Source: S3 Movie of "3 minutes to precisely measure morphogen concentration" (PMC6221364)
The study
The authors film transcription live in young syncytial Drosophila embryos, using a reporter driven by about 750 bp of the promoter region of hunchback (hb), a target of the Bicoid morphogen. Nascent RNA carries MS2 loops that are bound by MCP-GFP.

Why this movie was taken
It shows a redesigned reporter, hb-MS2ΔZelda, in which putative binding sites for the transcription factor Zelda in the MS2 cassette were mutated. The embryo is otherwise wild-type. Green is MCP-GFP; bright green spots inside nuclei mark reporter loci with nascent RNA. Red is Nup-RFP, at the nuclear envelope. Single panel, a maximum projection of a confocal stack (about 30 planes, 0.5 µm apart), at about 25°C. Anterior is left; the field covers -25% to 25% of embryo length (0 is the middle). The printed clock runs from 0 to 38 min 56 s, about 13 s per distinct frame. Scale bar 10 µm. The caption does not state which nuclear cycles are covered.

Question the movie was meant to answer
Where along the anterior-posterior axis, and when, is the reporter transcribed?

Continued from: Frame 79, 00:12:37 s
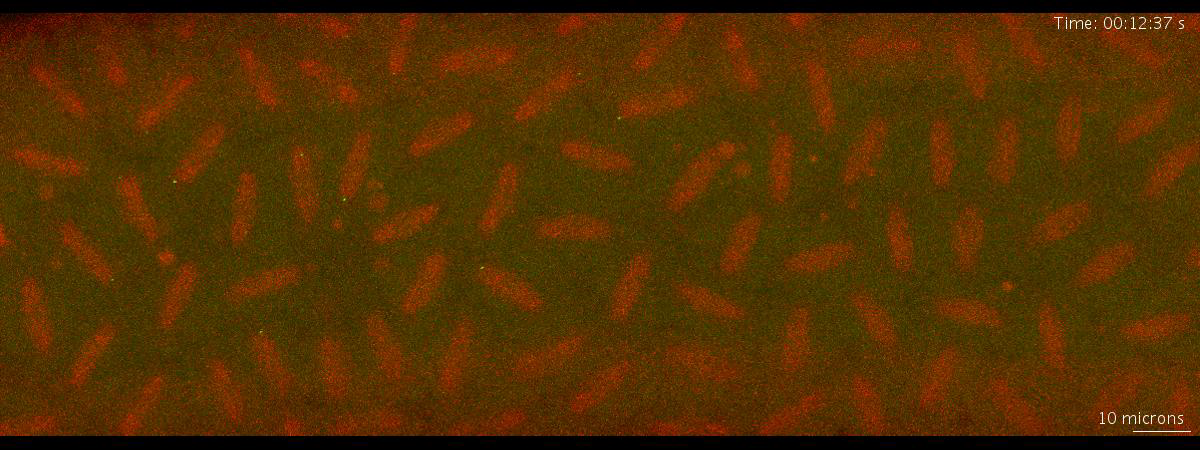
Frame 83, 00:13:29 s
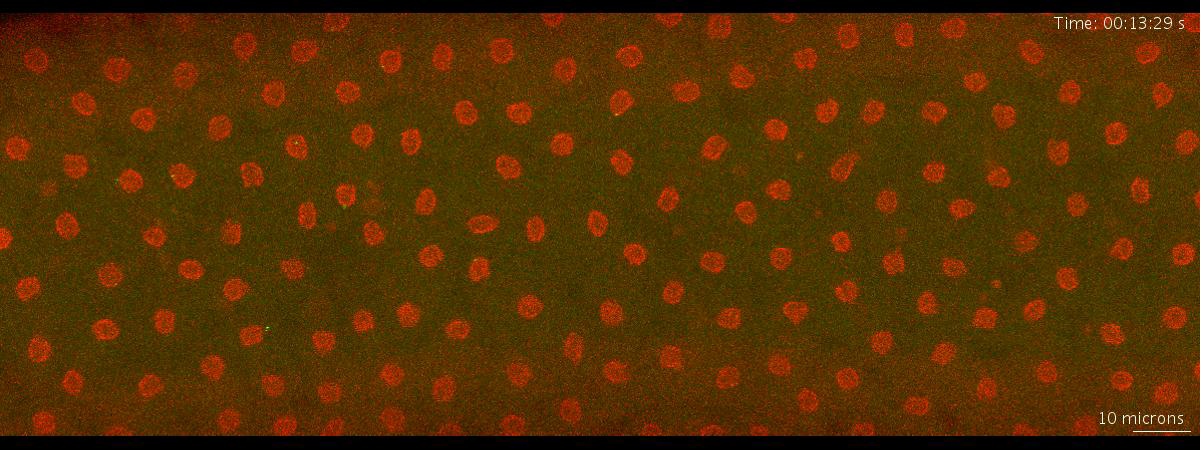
The nuclei finish dividing and begin rebuilding envelopes, roughly doubling in number. By 12:50 Nup-RFP gathers at both ends of each spindle; by 13:03 sisters about 10 µm apart are joined only by faint strands, and by 13:16 they are compact. Nucleoporins are probably returning to the segregated chromosomes as mitotic phosphorylation is reversed. Small Nup-RFP remnants linger between some sisters, consistent with discarded old spindle envelope. At 13:03 anterior daughters look slightly more compact than posterior ones, so any mitotic wave is only about one frame deep.

By 13:29 the daughters have swollen to roughly 4.5 µm and some show early rims at all positions, repeating the last exit at a similar pace. If the previous interphase was cycle 11, this is the start of cycle 12.

The reporter has not visibly restarted. A few faint MCP-GFP spots remain, in the anterior half apart from one carried by a daughter at mid-embryo; another lies clearly outside its daughter, again fitting leftover RNA excluded during resealing, while those overlapping daughters remain ambiguous.

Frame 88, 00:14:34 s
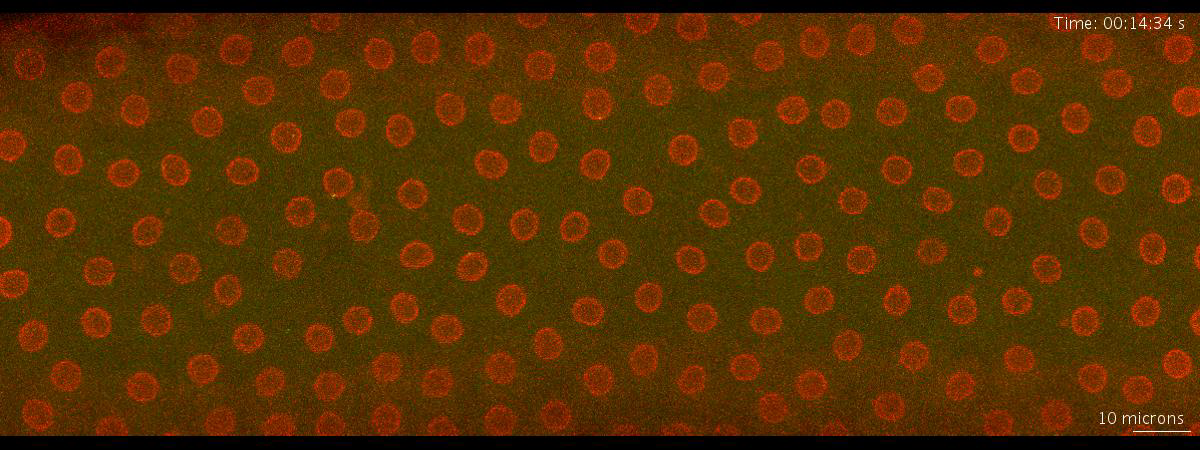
The daughter nuclei are sealing their envelopes and re-entering interphase. Nup-RFP goes from a mottled fill to nearly continuous rims in most nuclei by about 13:55, at all positions. The nuclei then round up and swell from roughly 4.5 to a little over 5 µm by 14:34. Pore assembly and restarted import probably drive this, as after the last division.

The shared cytoplasm also flows, more strongly than last time. Posterior nuclei travel anteriorly by about 5 to 6 µm, those around mid-embryo by about 2 to 5 µm, and those near the anterior edge by only about 1 µm. The previous exit converged from both sides; this one runs a single way, mildly compressing the nuclear array. Collective nuclear displacements along the long axis after anaphase are known in fly embryos (PMC3813724); cortical actomyosin contraction is one possible driver, but it is not labelled here.

The reporter shows no convincing restart. A few MCP-GFP spots carried over from mitosis persist or fade. One stays at the rim of a nucleus near mid-embryo; whether it is leftover RNA is unclear.

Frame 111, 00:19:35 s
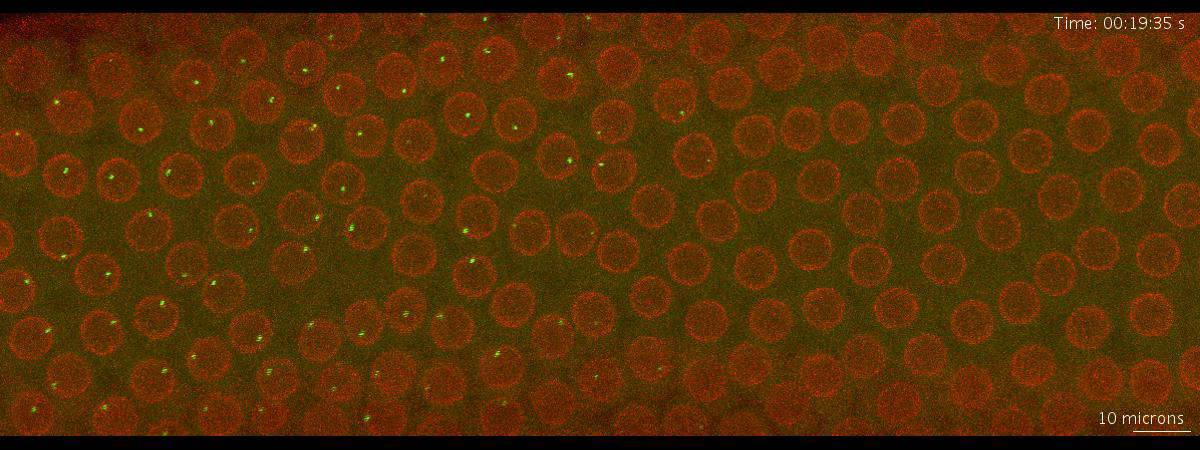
The anterior nuclei have restarted the reporter in what is probably cycle 12. About six faint MCP-GFP spots are visible by 16:19, some thirty nuclei have one by 16:45, about forty-five by 16:58 and roughly seventy by 19:35. The first appear about two and a half minutes after rims re-formed, close to the previous lag, so re-entry of Bicoid, polymerase loading and RNA accumulation probably again set the delay.

This time onset runs from anterior to posterior: the first spots all lie more than 10% of embryo length ahead of the middle, and the active zone reaches mid-embryo about half a minute later. The nuclei resealed almost together, so earlier mitotic exit explains only part of this; higher Bicoid probably speeds activation, as onset of other hb reporters depends on position (PMC8975551). At the plateau nearly every anterior nucleus is active. Around mid-embryo active and silent neighbours mix: about four in five carry a spot just ahead of the middle, but only about one in three within 5% behind it, as expected if activation becomes chancy at intermediate Bicoid. Farther back no nucleus holds a lasting spot, although all swell from about 5 to 7 µm. This repeated boundary strengthens the case for a spatial limit.

Posterior nuclei drift another 3 µm anteriorly until about 15:27, then return 4 to 5 µm by 18:42, so this flow also relaxes.

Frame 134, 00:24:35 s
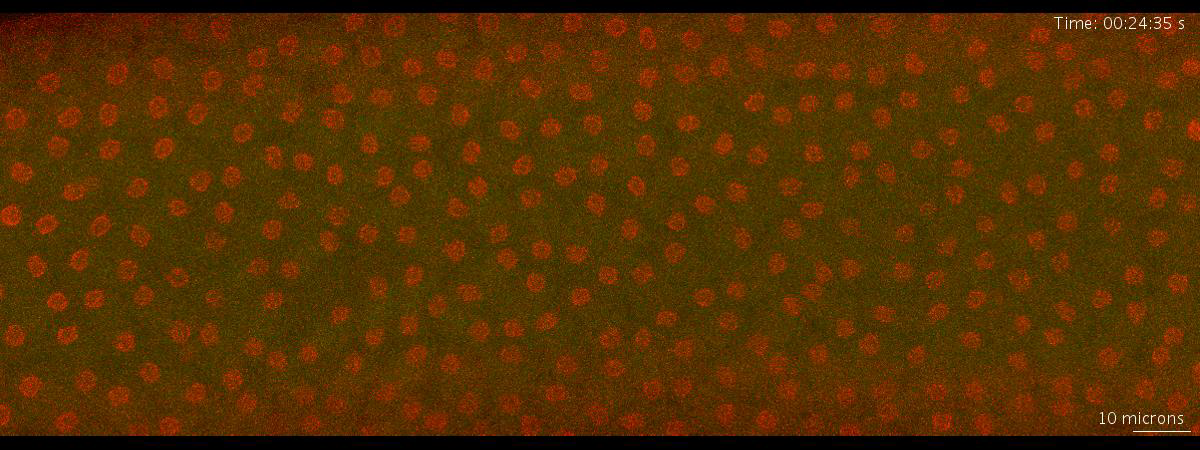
The nuclei end what is probably cycle 12 and divide, aborting reporter transcription. At 20:27 closed Nup-RFP rims still surround many active anterior nuclei, so MCP-GFP spots persisted for about four minutes, longer than last cycle. Rims fail first anteriorly, at about 20:45, and some 20 s later at the posterior edge; spots dim with them, and by 22:11 at most a trace remains. Mitotic kinases probably dismantle pores while chromosome condensation stops polymerase. Unlike before, almost no discrete spots survive into metaphase. Instead MCP-GFP becomes slightly more concentrated in anterior than posterior nuclear regions from 20:52 to 23:29, perhaps released MS2 RNA spread through the spindle region.

At 23:42 most anterior spindles are stretched in anaphase while many posterior ones remain compact, and at 24:35 anterior daughters, about 4 µm across, show clearer rims. With the earlier rim loss, this is the best evidence yet for an anterior-led mitotic wave, deeper than in earlier divisions. Slower waves at later cycles are known in fly embryos (PMC3813724); Cdk1 activity or mechanical coupling through the shared cytoplasm could carry them.

Rim loss recurs after about eleven minutes, supporting cycle 12. Posterior nuclei stayed silent throughout this longer interphase, further favouring a spatial limit. The doubled nuclei now begin probable cycle 13, with no visible restart.

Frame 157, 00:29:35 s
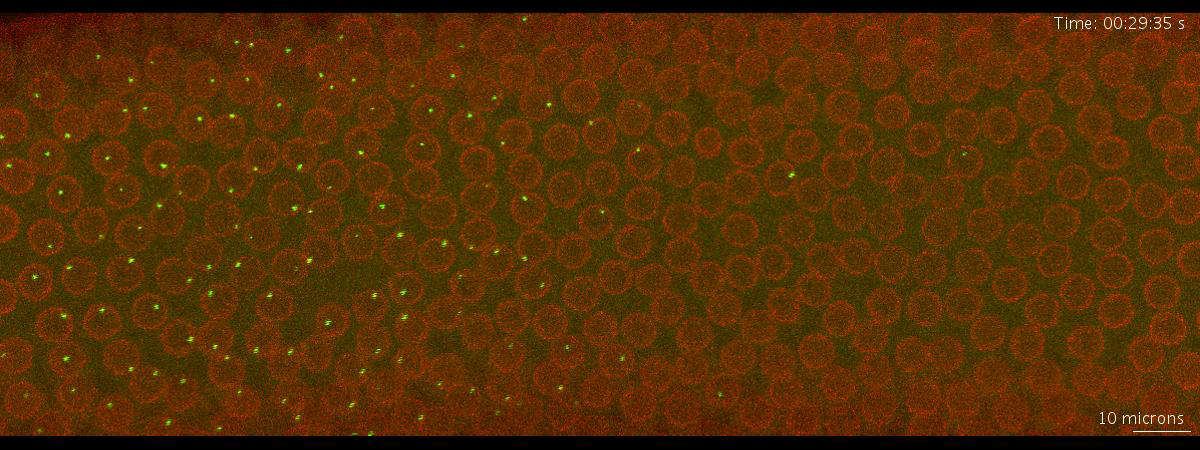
Anterior nuclei have restarted the reporter in probable cycle 13. Nup-RFP rims close along the whole axis by 25:13 to 25:27, with posterior nuclei catching up on their late mitotic exit, then nuclei swell from about 4 to 6.5 µm, probably through renewed import and chromatin decondensation. Meanwhile the whole nuclear layer shifts about 5 µm anteriorly by 25:27 and mostly returns over the next two minutes, another transient flow at mitotic exit. No convincing MCP-GFP spot is visible at 26:58, but about ten are by 27:24, nearly forty by 27:50 and around 120 by 29:35. The first follow closure of the anterior rims by about two and a half minutes, the same lag as before, so Bicoid re-entry, polymerase loading and RNA accumulation probably still set it.

The earliest spots, at 27:24, are all well anterior, and the active zone fills back to about the middle within the next minute or so. Higher Bicoid could explain this order, but the earlier anterior mitotic exit probably contributes.

A few nuclei now fire farther back. One, about 8% of embryo length behind the middle, keeps its spot from 28:43 to 29:35; others near 5% and 15% light up by 29:08 and still hold spots at 29:35. Posterior silence is therefore not absolute: low Bicoid probably makes activation rare rather than impossible.

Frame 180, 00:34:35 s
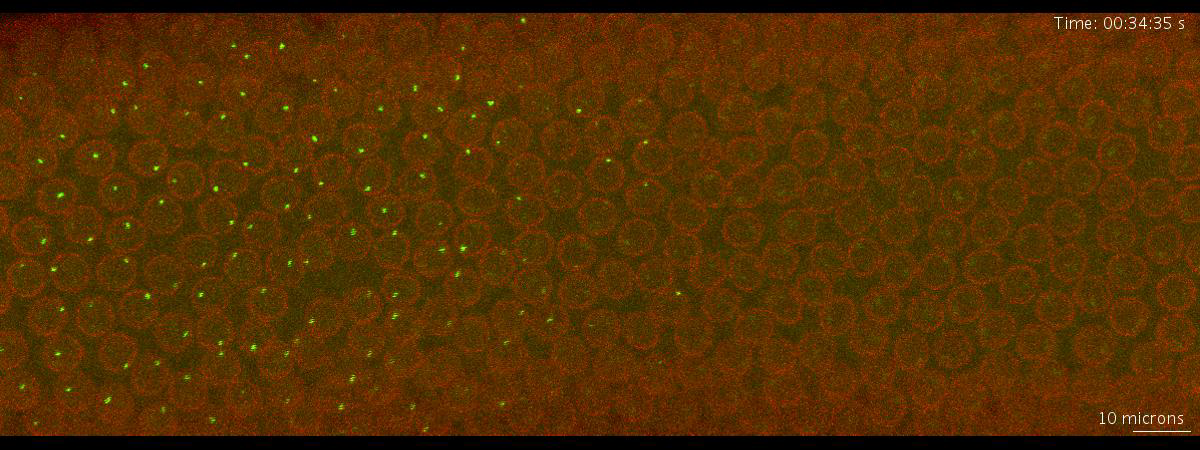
The embryo is now in a sustained phase of hb reporter transcription, made possible by a longer interphase. Nup-RFP rims stay closed more than nine minutes after re-forming, past the roughly seven of the previous interphase. This supports cycle 13, probably because checkpoint signalling delays Cdk1. Nuclei grow slowly from about 6.5 to 7 µm, and their rims fade.

Anterior activity has reached a plateau: about 120 to 130 MCP-GFP spots persist from 30:00 onward. Most of those followed keep one throughout, while individual spots dim and brighten, as expected if initiation fluctuates or the locus changes depth. The plateau probably reflects polymerase loading balanced against release of finished RNA.

The boundary does not advance despite the extra minutes, making slow posterior activation less likely. Activity thins just ahead of mid-embryo, and the rearmost clear spot lies about 3% behind it. The farther posterior spots fade one by one: that near 15% by about 30:30, that near 5% by about 31:20, and that near 8% by about 32:30, so low Bicoid probably permits only brief, rare firing there.

From about 32:30 many posterior nuclei also gain a faint, hazy MCP-GFP patch about 2 µm wide. These patches are broader and several times weaker than reporter spots and appear far beyond the boundary, so they are probably local accumulations of MCP-GFP rather than a spread of hb transcription; what they mark is unknown.

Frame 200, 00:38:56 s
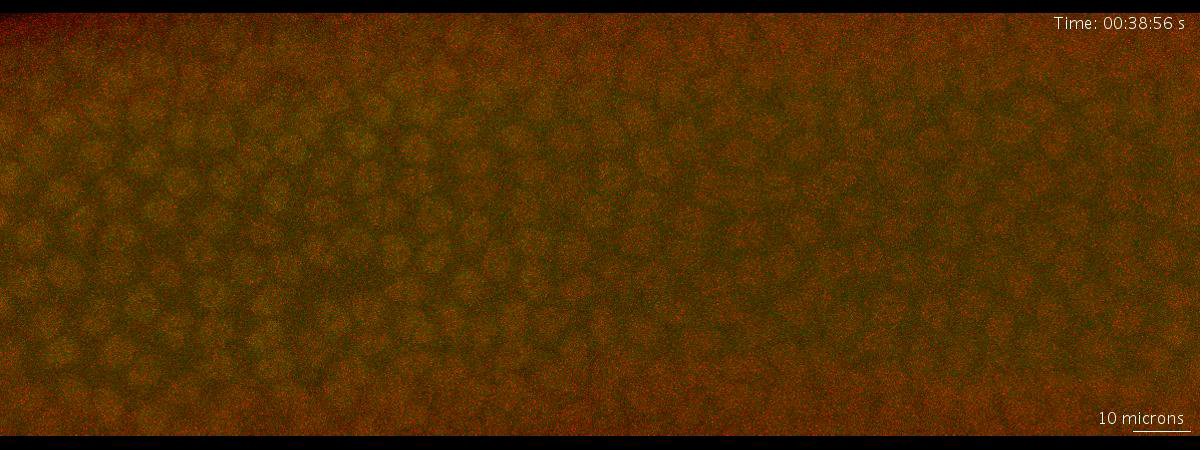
The nuclei leave probable cycle 13 and enter mitosis, ending the reporter's longest burst. At 36:06 Nup-RFP rims are still present, though faint and patchy anteriorly. By 36:45 they have dissolved into diffuse discs along most of the axis, and these shrink from about 7 to 5.5–6 µm. Rim loss comes roughly 15 minutes after the last, a longer gap than before, fitting cycle 13. No anaphase separation is resolvable in the weak final signal, so the movie ends before division can be seen.

Over a hundred anterior nuclei still carry an MCP-GFP spot at 35:14. Spots dim and thin as rims fail, only a few faint ones remain at 37:25, and none is clear by 38:17. The hazy patches in posterior nuclei fade as well, by about 36:30. This near-simultaneous loss fits mitotic condensation halting polymerase rather than the promoter region losing Bicoid input.

As the spots go, MCP-GFP spreads evenly through the anterior nuclei and stays brighter there than in the cytoplasm to the end, fading out at mid-embryo like the spots did; posterior nuclei barely show it. Nup-RFP is equally strong along the axis, so this is not simply better retention of everything. It is probably reporter RNA released from its loci and still held, with bound MCP-GFP, in the nuclear region.

The boundary held just behind mid-embryo until shutdown. Across three complete interphases, the reporter was thus active mainly anteriorly, from about two and a half minutes after envelope closure until mitosis. Low Bicoid probably sets the limit, but Bicoid was not imaged or altered here.

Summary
Nuclei share one cytoplasm and alternate between brief interphases, when the hb reporter can be transcribed, and mitoses, which stop it. The movie opens late in probable cycle 10, with MCP-GFP spots in a few anterior nuclei, and follows three divisions. Nup-RFP rims dissolve near 0.5, 9.5, 21 and 36.5 min and re-form near 4.5, 14 and 25 min. Successive rim losses are about 9, 11 and 15 min apart, fitting cycles 11 to 13.

In each complete interphase, nuclei swell for about two and a half minutes before spots appear, at about 7:24, 16:06–16:19 and 27:11–27:24. This probably covers Bicoid re-entry, polymerase loading and RNA accumulation. At peak, roughly 30, 70 and 120–130 spots are visible, almost all anterior, for windows of about 2–3, 4–5 and 9 min. Spots then fade as rims fail, probably because condensation halts polymerase. Posterior nuclei rebuild and swell similarly but stay almost entirely silent, so slow rebuilding is an unlikely cause.

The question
The reporter is transcribed mainly from the anterior edge of the field to about mid-embryo, with the rearmost lasting spots usually 2–4% of embryo length behind it. In cycle 12 nearly all nuclei ahead of -10% are active, about one in three between 0 and 5%, and none lastingly beyond. It is active from about two and a half minutes after envelope closure until mitosis; in cycles 12 and 13 onset starts anteriorly and reaches mid-embryo within about a minute. Frames at 8:42, 19:35 and 29:35–34:35 show this boundary recurring; 4:08 and 38:56 show mitosis without new activity. The rare exceptions are three nuclei near 5, 8 and 15% between 28:43 and about 32:11. Hazy MCP-GFP patches in posterior nuclei from about 32:30 to 36 min are weaker and broader than reporter spots and are not counted as activity.

The movie answers where and when clearly for cycles 11 to 13 in this embryo, but only partly for cycle 10, caught at its end. Cycle numbers are inferred. The paper's S4 movie shows the same anterior domain in cycle 13 for four embryos with this reporter. The present movie cannot show what mutating the Zelda sites changed, or that Bicoid sets the boundary, without the unmutated reporter and altered Bicoid.

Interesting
1. Some MCP-GFP spots survive the first two mitoses at spindle edges or tips, and a few end up in the cytoplasm; one leaves its nucleus's rim at about 5:39–5:52 and vanishes within half a minute. In the last mitosis few spots survive, but MCP-GFP fills the anterior nuclei with the same boundary as the spots (36:45–38:56). Both could be released MS2 RNA, clustered early and dispersed later. I am fairly sure the cytoplasmic spots have left their loci, less sure that the haze is RNA. Labelling the reporter DNA, and imaging MCP-GFP without a reporter, would test this.

2. The anterior lead at mitosis grows, from within one frame at the first rim loss to about 15 s at the second and 20 s at the third. Slower waves at later cycles are known (PMC3813724), but whether Cdk1 signalling or mechanical coupling carries them is not shown here. I am fairly sure of the lead, unsure of the cause; a Cdk1 activity sensor could test it.

3. The restart lag stays near two and a half minutes although interphase lengthens, and active and silent neighbours mix near the boundary. A fixed post-mitotic delay may precede chance activation at limiting Bicoid. I am moderately sure of the lag, less of the mechanism. Imaging labelled Bicoid with the reporter, and changing Bicoid dose, would test this.

